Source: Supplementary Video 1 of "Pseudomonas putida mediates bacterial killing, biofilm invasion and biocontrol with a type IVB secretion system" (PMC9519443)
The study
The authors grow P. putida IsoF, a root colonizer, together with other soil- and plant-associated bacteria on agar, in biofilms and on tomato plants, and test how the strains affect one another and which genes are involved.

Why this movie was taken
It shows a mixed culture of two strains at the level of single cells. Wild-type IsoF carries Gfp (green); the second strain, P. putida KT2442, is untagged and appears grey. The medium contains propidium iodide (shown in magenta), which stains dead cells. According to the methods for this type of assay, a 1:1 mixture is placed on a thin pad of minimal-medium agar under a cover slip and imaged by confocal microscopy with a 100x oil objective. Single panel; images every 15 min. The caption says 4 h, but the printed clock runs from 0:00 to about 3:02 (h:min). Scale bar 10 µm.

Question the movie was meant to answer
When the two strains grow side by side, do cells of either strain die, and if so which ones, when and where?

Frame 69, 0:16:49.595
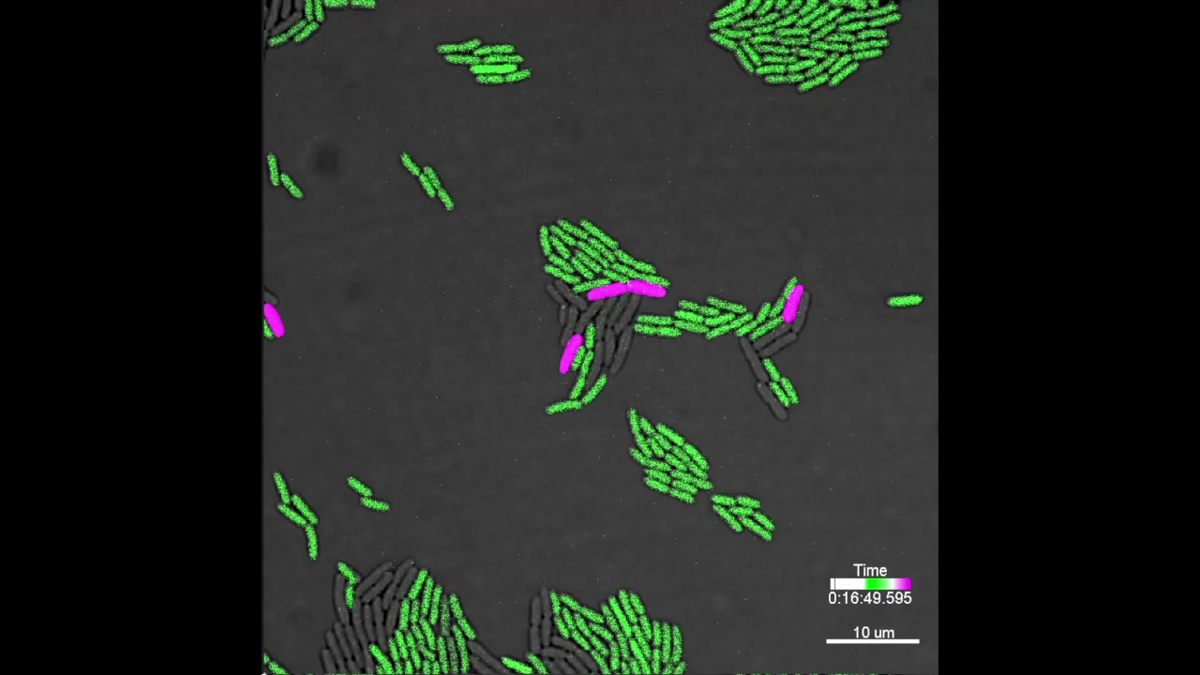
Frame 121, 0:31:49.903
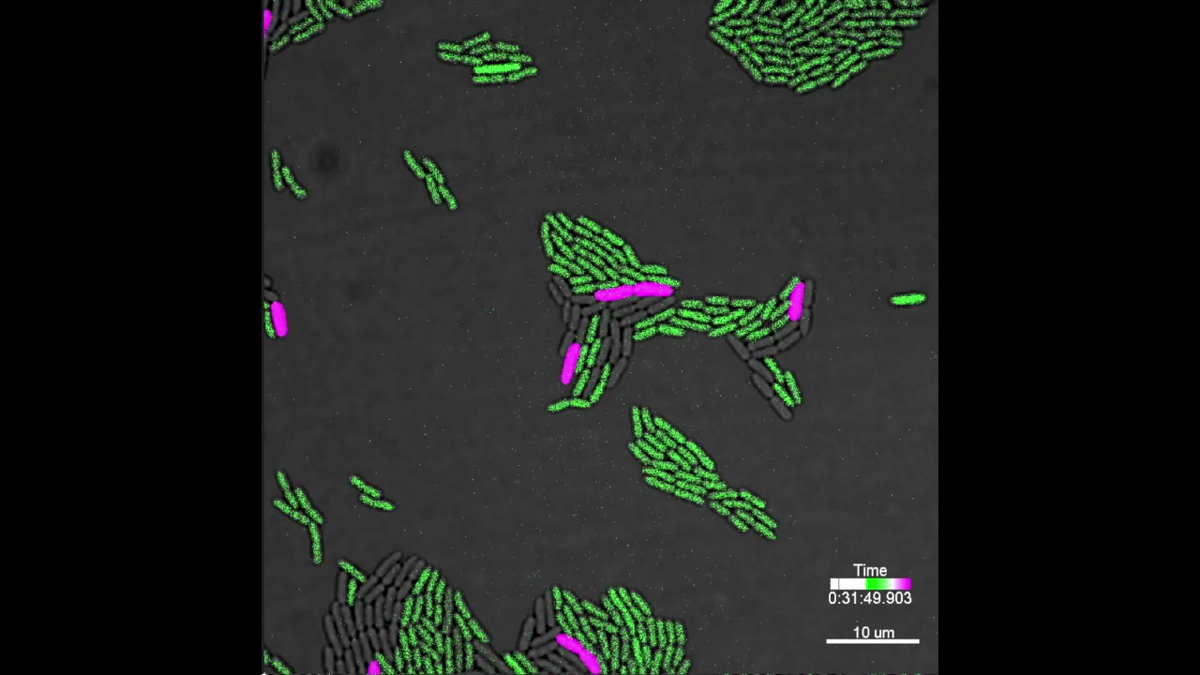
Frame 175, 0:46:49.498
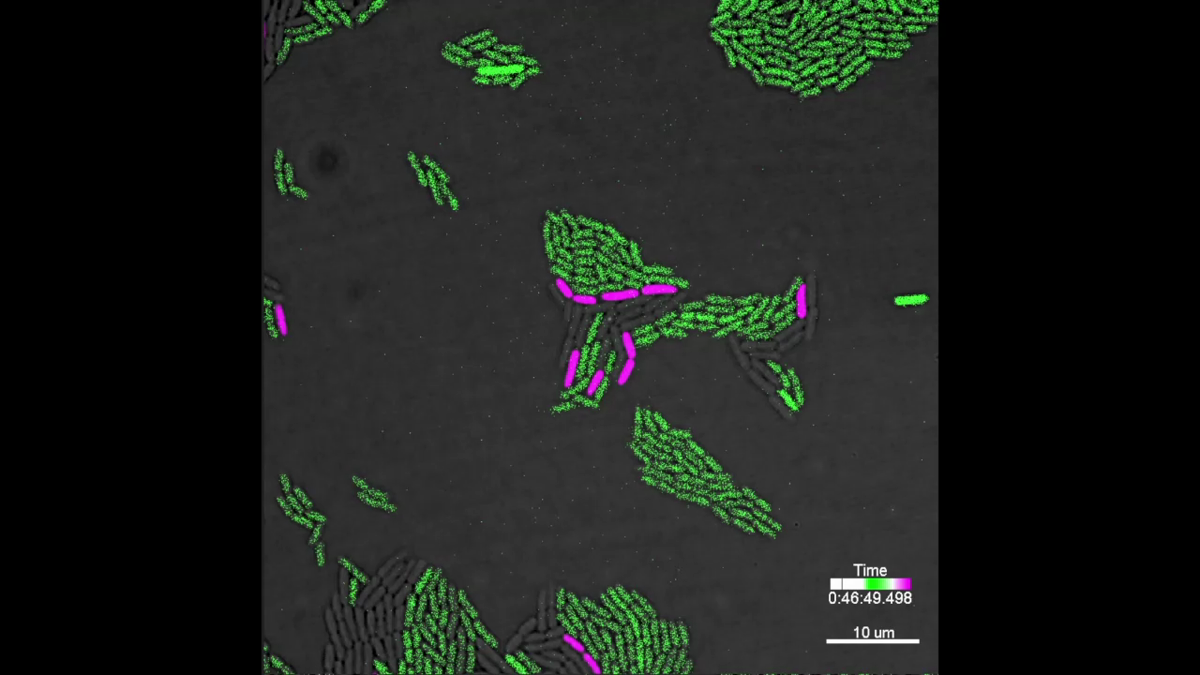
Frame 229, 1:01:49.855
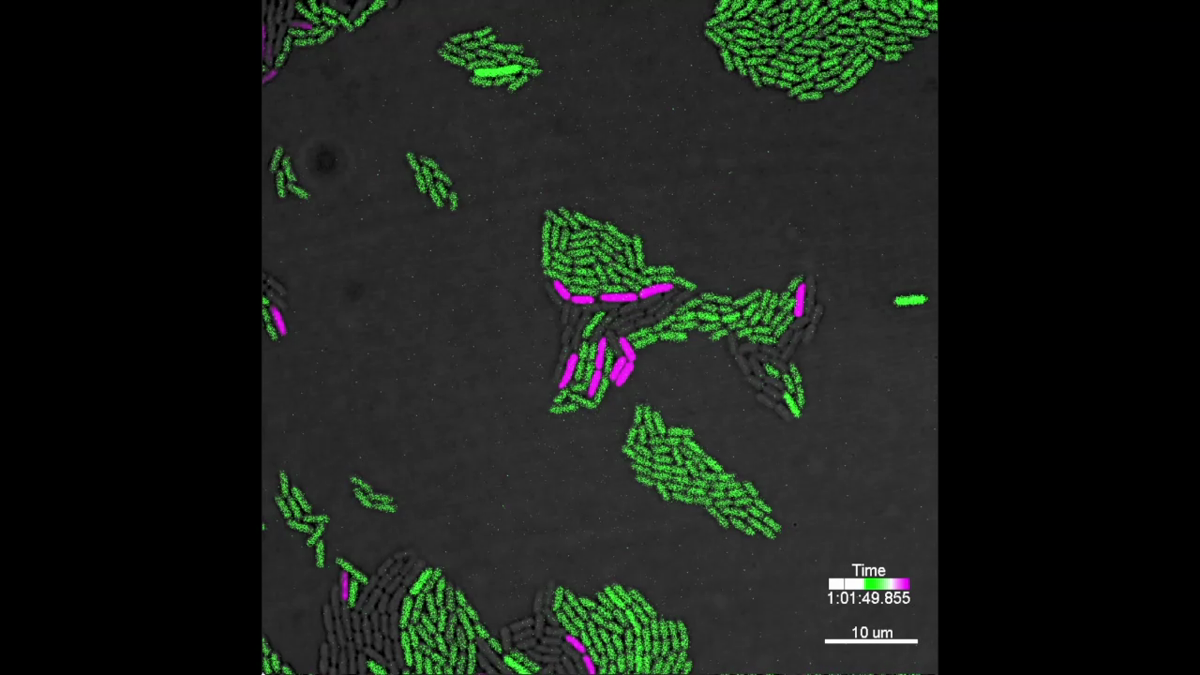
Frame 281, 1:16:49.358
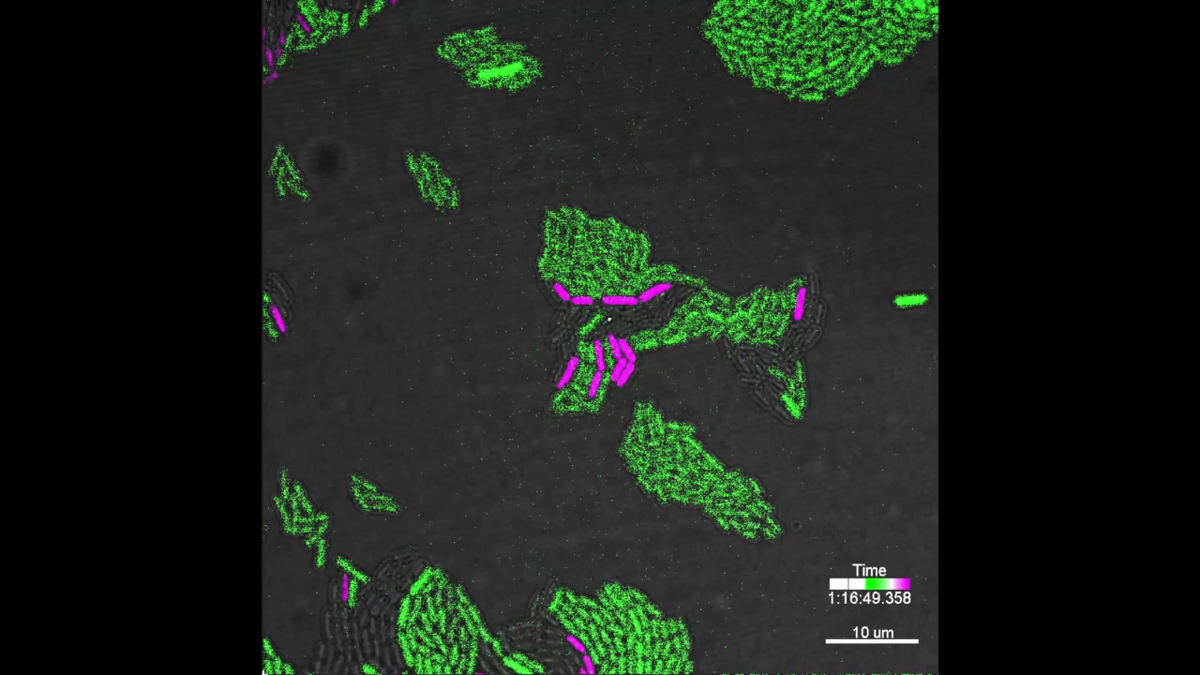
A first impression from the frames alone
KT2442 often dies in end-to-end pairs that stain within the same interval. Seen: paired victims recur: under the upper patch by 0:16, in the lower-right patch by 0:31, on the central flank by 0:46, against the arm and in the corpse-row gap by 1:31, and beneath the arm and in the central pocket by 2:16. Independent chance hits on single cells need not produce so many same-interval pairs. Inference: a cell may be hit before septation finishes, so both halves share the effector; sisters may inherit damage; or cells may be more vulnerable at division, which would suit a cell-wall-targeting effector. The simple alternative is geometric: sisters lie in files along the border and share attackers.

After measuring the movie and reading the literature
Some killed bacteria die alongside their sister
In one field where one soil bacterium kills another on contact, 3 of 12 newly separated sister pairs touching the killer died together within 15 minutes, more than the roughly 1 expected by chance, but shared exposure to the killer could explain it.

What cannot be tested comes first. The movie has 13 images 15 min apart, one field, no companion movie, and no marker of delivery or septum. Cause is therefore untested, and 'together' means within about 15 min.

P. putida IsoF kills touching KT2442 cells, and the first reader saw victims staining in end-to-end pairs. Five clear pairs exist, about 10 of some 32 scorable victims, so 'often' is too strong for clear pairs. Two listed examples fail: the right-cluster victims are 15 min apart and side by side, and the corpse-row body is single. Three small two-lobed bodies are ambiguous.

Three of the five pairs are proven sisters: one cell, then two, then two corpses in consecutive images. The other two have unknown ancestry.

Is this more than sharing a border? I traced 18 newborn sister pairs and measured their gap to IsoF. Of 12 with both sisters in contact, 3 lost both within one interval, against 0.9 expected (p=0.011); 4 lost both within two, against 1.6 (p=0.006); most lost neither. The result survives dropping any key pair (p about 0.04 and 0.013).

It also weakens in several tests. Shuffling within regions gives p=0.05 for one interval; the central cluster alone gives 0.24. Touching non-sisters never died together (0 of 11), but only 0.66 was expected, so that control is uninformative; comparing sisters with non-sisters directly gives p=0.11 for one interval and 0.04 for two. The idea also came from this movie.

So newly separated sisters in this field probably share fate somewhat beyond mere contact. Shared position is the simplest cause. A hit on the mother is not excluded: the order of events fits, and the flank sisters touch different IsoF cells. Against it, all co-dying traced sisters were in contact, one pair was already two full-length cells before staining, and a contacting file pair in the right cluster split. Weakness at division gains little, since nearly all traced cells divided at the same time and 17 of 24 contacting newborns survived the next interval. The cell-wall idea has no support in the passages read; the paper predicts cytosolic proteins.

Fig. 1c prints the early pairs without comment; Fig. 4d, Extended Data 2 and 10, and Fig. S5 cannot resolve them. The nearest opened paper shows lineage-linked death under streptomycin; only its extension to contact killing is left, resting on a handful of pairs.

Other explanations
1. Local geometry (sisters in file share attackers and contact time). For: pairs lie along IsoF edges; test weakens inside one region (p=0.24 centre, 0.05 stratified). Against: contact fraction equal in dead and surviving cells; flank sisters have different nearest IsoF cells. The non-sister control (0/11, 0.66 expected) is too small to exclude it. About 40%.
2. Hit on the mother before separation, toxin or damage shared. For: order of events in 3 pairs, two-lobed bodies. Against: no delivery time; pair 1; split file pair. About 25%.
3. Weakness at division. For: two-lobed bodies only. Against: nearly every traced KT2442 cell divided between t1 and t2, so being newborn at death is expected; most contacting newborns survived (17 of 24 after one interval). About 8%.
4. Chance, post-hoc choice or tracing error. 12 pairs, one field, two of them from an incompletely traced t1 cohort. About 25%.
5. Staining artefact (magenta saturated and looking dilated at t1-t2). Both bodies stay separate later in the five clear pairs. About 2%.

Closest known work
NEAREST OPENED: PMC3527273 (passages): E. coli under low streptomycin; stress and death propagate within lineages. Same: fate passed through division. Differs: diffusible drug, no contact killing, and it stresses divergence between sisters. Left as new: a small-count hint that sisters also die together under contact killing.
PMC6759196 (passages): Stenotrophomonas type IV secretion killing filmed on pads every 10 min; a delivered effector slows growth while target cells continue dividing. Same: single-cell contact killing. Differs: lysis counted per contact; no sister co-death analysis in the passages read.
PMC11094676 (passages): cites work that septating cells are more susceptible to antimicrobials; finds no such effect in non-growing cells. Bears only on rival 3.
PMC6299096 (abstract only): sister cancer cells share fate under cisplatin, not explained by proximity.
PMC9519443: source paper, passages and figures opened.
Searches on sister co-death under secretion-system attack or contact inhibition gave no direct report; titles and abstracts only, so weak evidence of absence.

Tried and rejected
Automatic counting of new magenta bodies merges touching corpses, so pairs were checked by eye. The impression that the lower flank cell lacked IsoF contact was wrong (gap -0.5 px). The non-sister comparison (0/11) first looked like strong support; its expected value is only 0.66, so I no longer count it as evidence. Death in newborns rejected as a sign of weakness because divisions were nearly synchronous. Lineages born after t2 were not scored systematically and focus is lost from t5; c11 (dead t4 and t5) was noted but left out of the test. Upper-left colony excluded as cropped and crowded.

